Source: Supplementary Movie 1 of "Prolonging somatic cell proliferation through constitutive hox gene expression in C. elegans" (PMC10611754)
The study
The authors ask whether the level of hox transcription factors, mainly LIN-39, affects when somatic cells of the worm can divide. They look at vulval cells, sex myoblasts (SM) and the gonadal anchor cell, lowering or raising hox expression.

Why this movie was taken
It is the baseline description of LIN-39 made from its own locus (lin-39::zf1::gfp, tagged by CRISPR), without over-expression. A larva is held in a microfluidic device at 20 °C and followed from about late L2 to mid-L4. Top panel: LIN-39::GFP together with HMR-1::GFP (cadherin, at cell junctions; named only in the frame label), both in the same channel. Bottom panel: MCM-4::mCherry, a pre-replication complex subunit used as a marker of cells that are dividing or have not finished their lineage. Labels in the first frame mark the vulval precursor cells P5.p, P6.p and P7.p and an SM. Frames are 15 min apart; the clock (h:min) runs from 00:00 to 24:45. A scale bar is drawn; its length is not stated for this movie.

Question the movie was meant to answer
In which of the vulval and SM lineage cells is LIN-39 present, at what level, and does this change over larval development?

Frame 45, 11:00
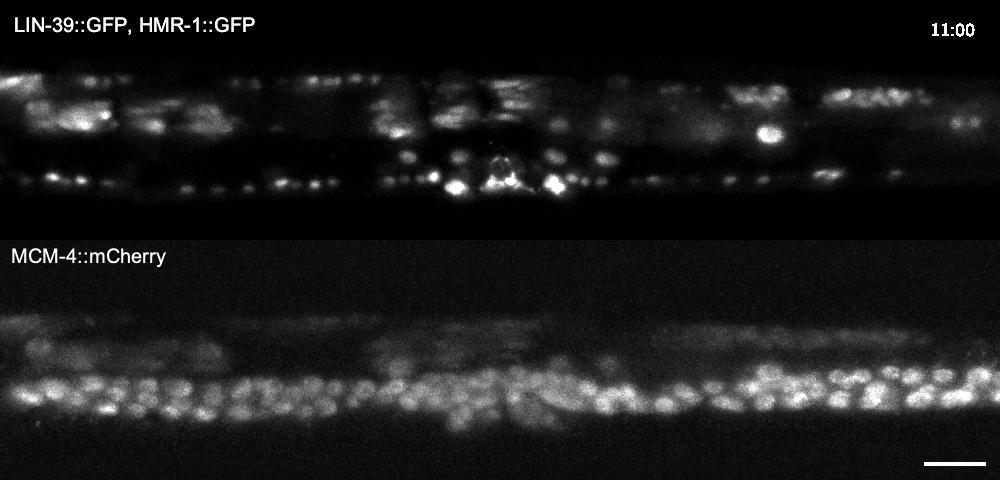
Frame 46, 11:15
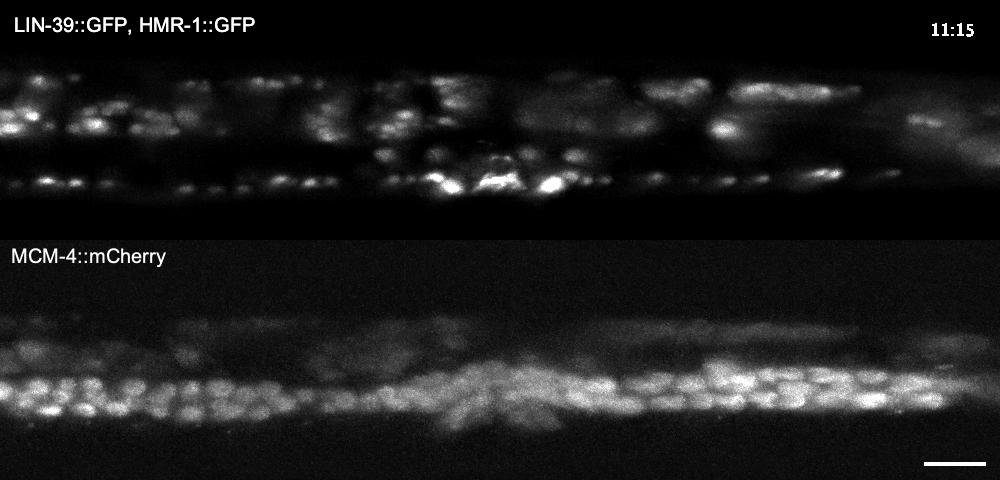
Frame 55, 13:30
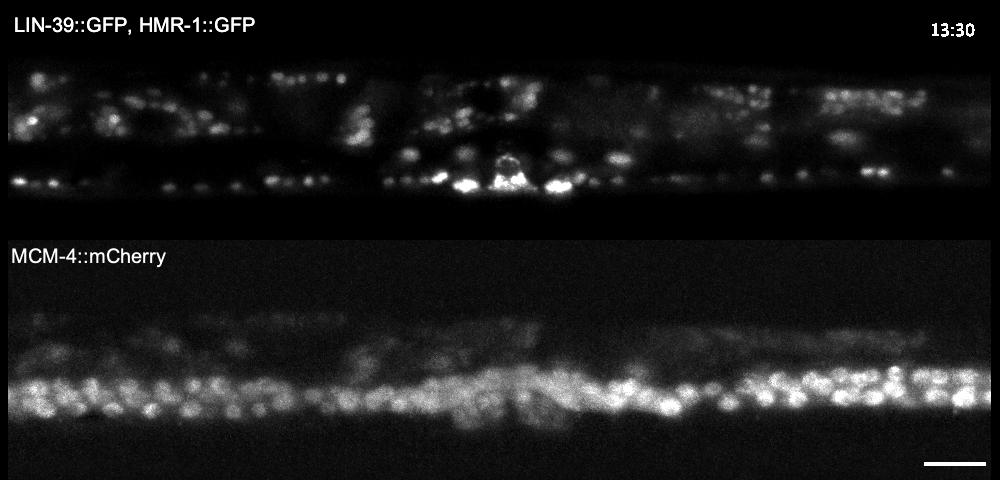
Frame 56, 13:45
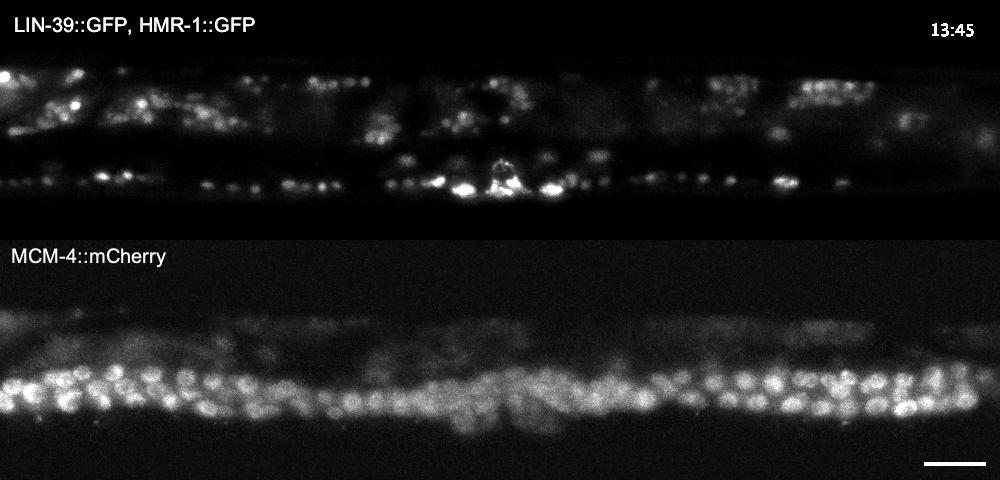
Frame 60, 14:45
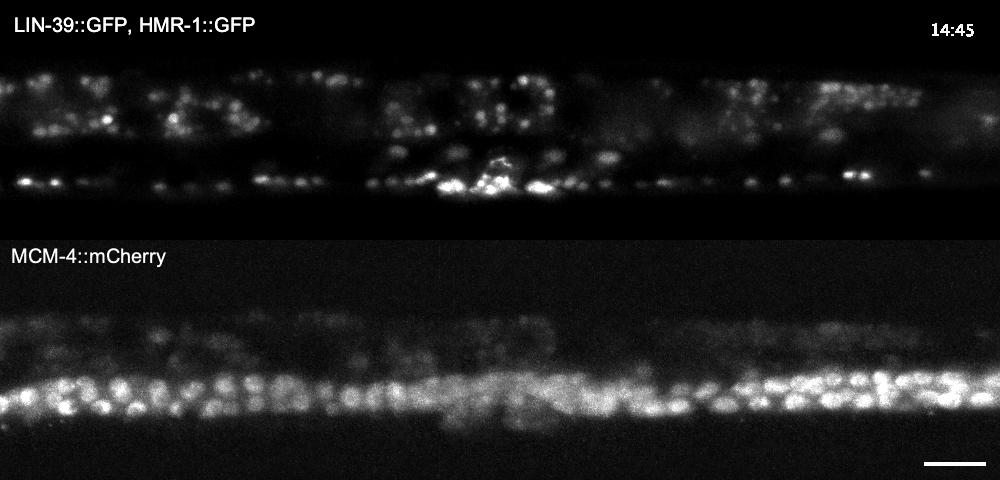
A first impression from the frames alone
Vulval shaping and SM division seem to share a long slow phase in L4 and resume together. Frames: vulval round three ends about 10:00 and a steep HMR-1 arch stands by 12:30. The arch then changes little apart from tilting until about 21:00. All four SM products stay single from 09:15-10:00 to 19:30-20:00. SM division then restarts, and within a few hours the vulva widens, fast after 22:45, and flares dorsally. Earlier divisions were only 2-5 h apart. Established: vulval shape normally progresses to a wide lumen within a few hours of the last divisions, and late larval nutritional checkpoints exist in C. elegans. Inference: a systemic signal (food, insulin, moulting or device stress) may have paused two unrelated lineages together. If so, the long SM interval is not specific to LIN-39 or to the SM lineage.

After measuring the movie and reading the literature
One worm's vulva and muscle precursors pause together
In one worm, vulval shaping and muscle-precursor division nearly halt together for about nine hours early in the last larval stage while the body lengthens little, and then all resume; this resembles an already published early-L4 food checkpoint, but feeding was not measured.

What could not be tested comes first: feeding, pumping, moulting, DAF-16 and worm orientation are invisible here, and no other movie lets the SMs be timed. Everything about joint timing rests on 1 animal and one body side.

In that animal the first reader's observation holds. The SM daughters finish their second division at 09:15-10:00. In the in-focus frames viewed, 4 of 4 descendants stay single until 19:15, and third divisions start at 19:30 and look complete by 20:30. The cadherin arch of the vulva forms at about 10:00-10:45 and is steep by 12:30. It stays narrow and pointed until about 20:30, squares off at 21:00-21:45 and opens from 23:00, judged by eye because the automatic measure failed.

I added the spacing of ventral-cord nuclei as a ruler along the body. It rose about 5% between frames 42 and 77 and about 25% between 77 and 100, turning up as the SMs divide. Two results weaken this. The right-hand segment is noisy and creeps about 8% during the hold. By eye, L3 growth was already slow, about 7% in 6.5 h. So the ruler shows a clear joint restart, not a sharp stop.

The vulval hold recurs in 1 of 2 scorable movies. S5 keeps a finger-shaped lumen for about 18 h, then opens it in about 4.5 h. S4, with the same transgene, passes this stage in about 5-6 h. Both over-express LIN-39 in the anchor cell and are not matched controls.

I found no mention in the source text, Figs 1 and 3 or supplements read; Figs 2, 4 and 5 were not opened. The biology is known. Starved larvae stop in early L4 after the vulval divisions, with SMs typically after two of three rounds and gonad elongation blocked (PMC4063711). The device paper reports slower L4 on chip, blames compression, warns about light, and notes slow growth of worms facing away from food (PMC8327290). Moult to L4.3-L4.4 normally takes about 4-5 h; the comparable span here is 11-14 h.

Verdict: observation confirmed in this animal; a systemic hold is the best reading (about 75%); its cause is untested. What is left as new is one continuous record of hold and release. Its main use is a caution against reading SM division intervals or LIN-39 kinetics from this movie as normal L4 timing. Many larvae, with food flow varied and a DAF-16 reporter, would separate the causes.

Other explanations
1. Compression, moulting delay or light dose: all named by the chip authors. Against a constant effect: recovery happens under continued imaging. Cannot be separated from food here. About 30%.
2. Ordinary lethargus: lasts about 2 h and motion-streaked frames occur through the period. Cannot alone fill 9 h. Under 5%.
3. SM-specific slow third cycle set by LIN-39, with slow vulva and growth independent of it: does not predict the shared timing, but one animal cannot exclude it. About 10%.
4. Coincidence of independently slow tissues: readouts turn up close together, but once, in one animal. About 12%.
5. Imaging artefact: not supported by a check or by separate landmarks. Under 3%.

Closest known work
PMC4063711 (opened), nearest: nutrient removal gives a systemic early-L4 checkpoint; vulva stops after its divisions, SMs typically after two rounds, gonad elongation also stops; DAF-2/DAF-16/DAF-9 control. Same: tissues and stage. Differs: deliberate starvation scored in populations. Left as new: only one continuously followed animal in which hold and release of both tissues are seen, with unknown food state.
PMC8327290 (opened): the device paper, same HMR-1::GFP marker; slower on-chip L4, t1-t2 vulval interval 3.8 h against 0.7 h, slower growth of wrongly oriented animals. Differs: no SM timing in the passages read; the hold here is longer than its averages.
PMC4464634 (opened): normal L4 sub-stage timing, used as reference.
PMC7370751 (title and abstract only): larval gene oscillator arrests in response to perturbation.

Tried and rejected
Automatic width of the arch apex failed: the threshold merged the arch with saturated vulA nuclei and one frame was mis-centred; its height values (about 20 px rising to about 46 px between frames 42 and 78) would contradict a static arch if taken at face value, but they reflect merging as HMR-1 brightens, so vulval timing is by eye. An unanchored cord fit gave unstable scales before frame 40 (correlations about 0.5-0.7) and was replaced by the anchored fit. The right cord segment leaves view after about frame 82. Body-width traces follow expression and panel padding: GFP-based width was flat at about 128-138 px for most of frames 42-76 and rose to about 140-150 after frame 79, consistent with the reading but not relied on.

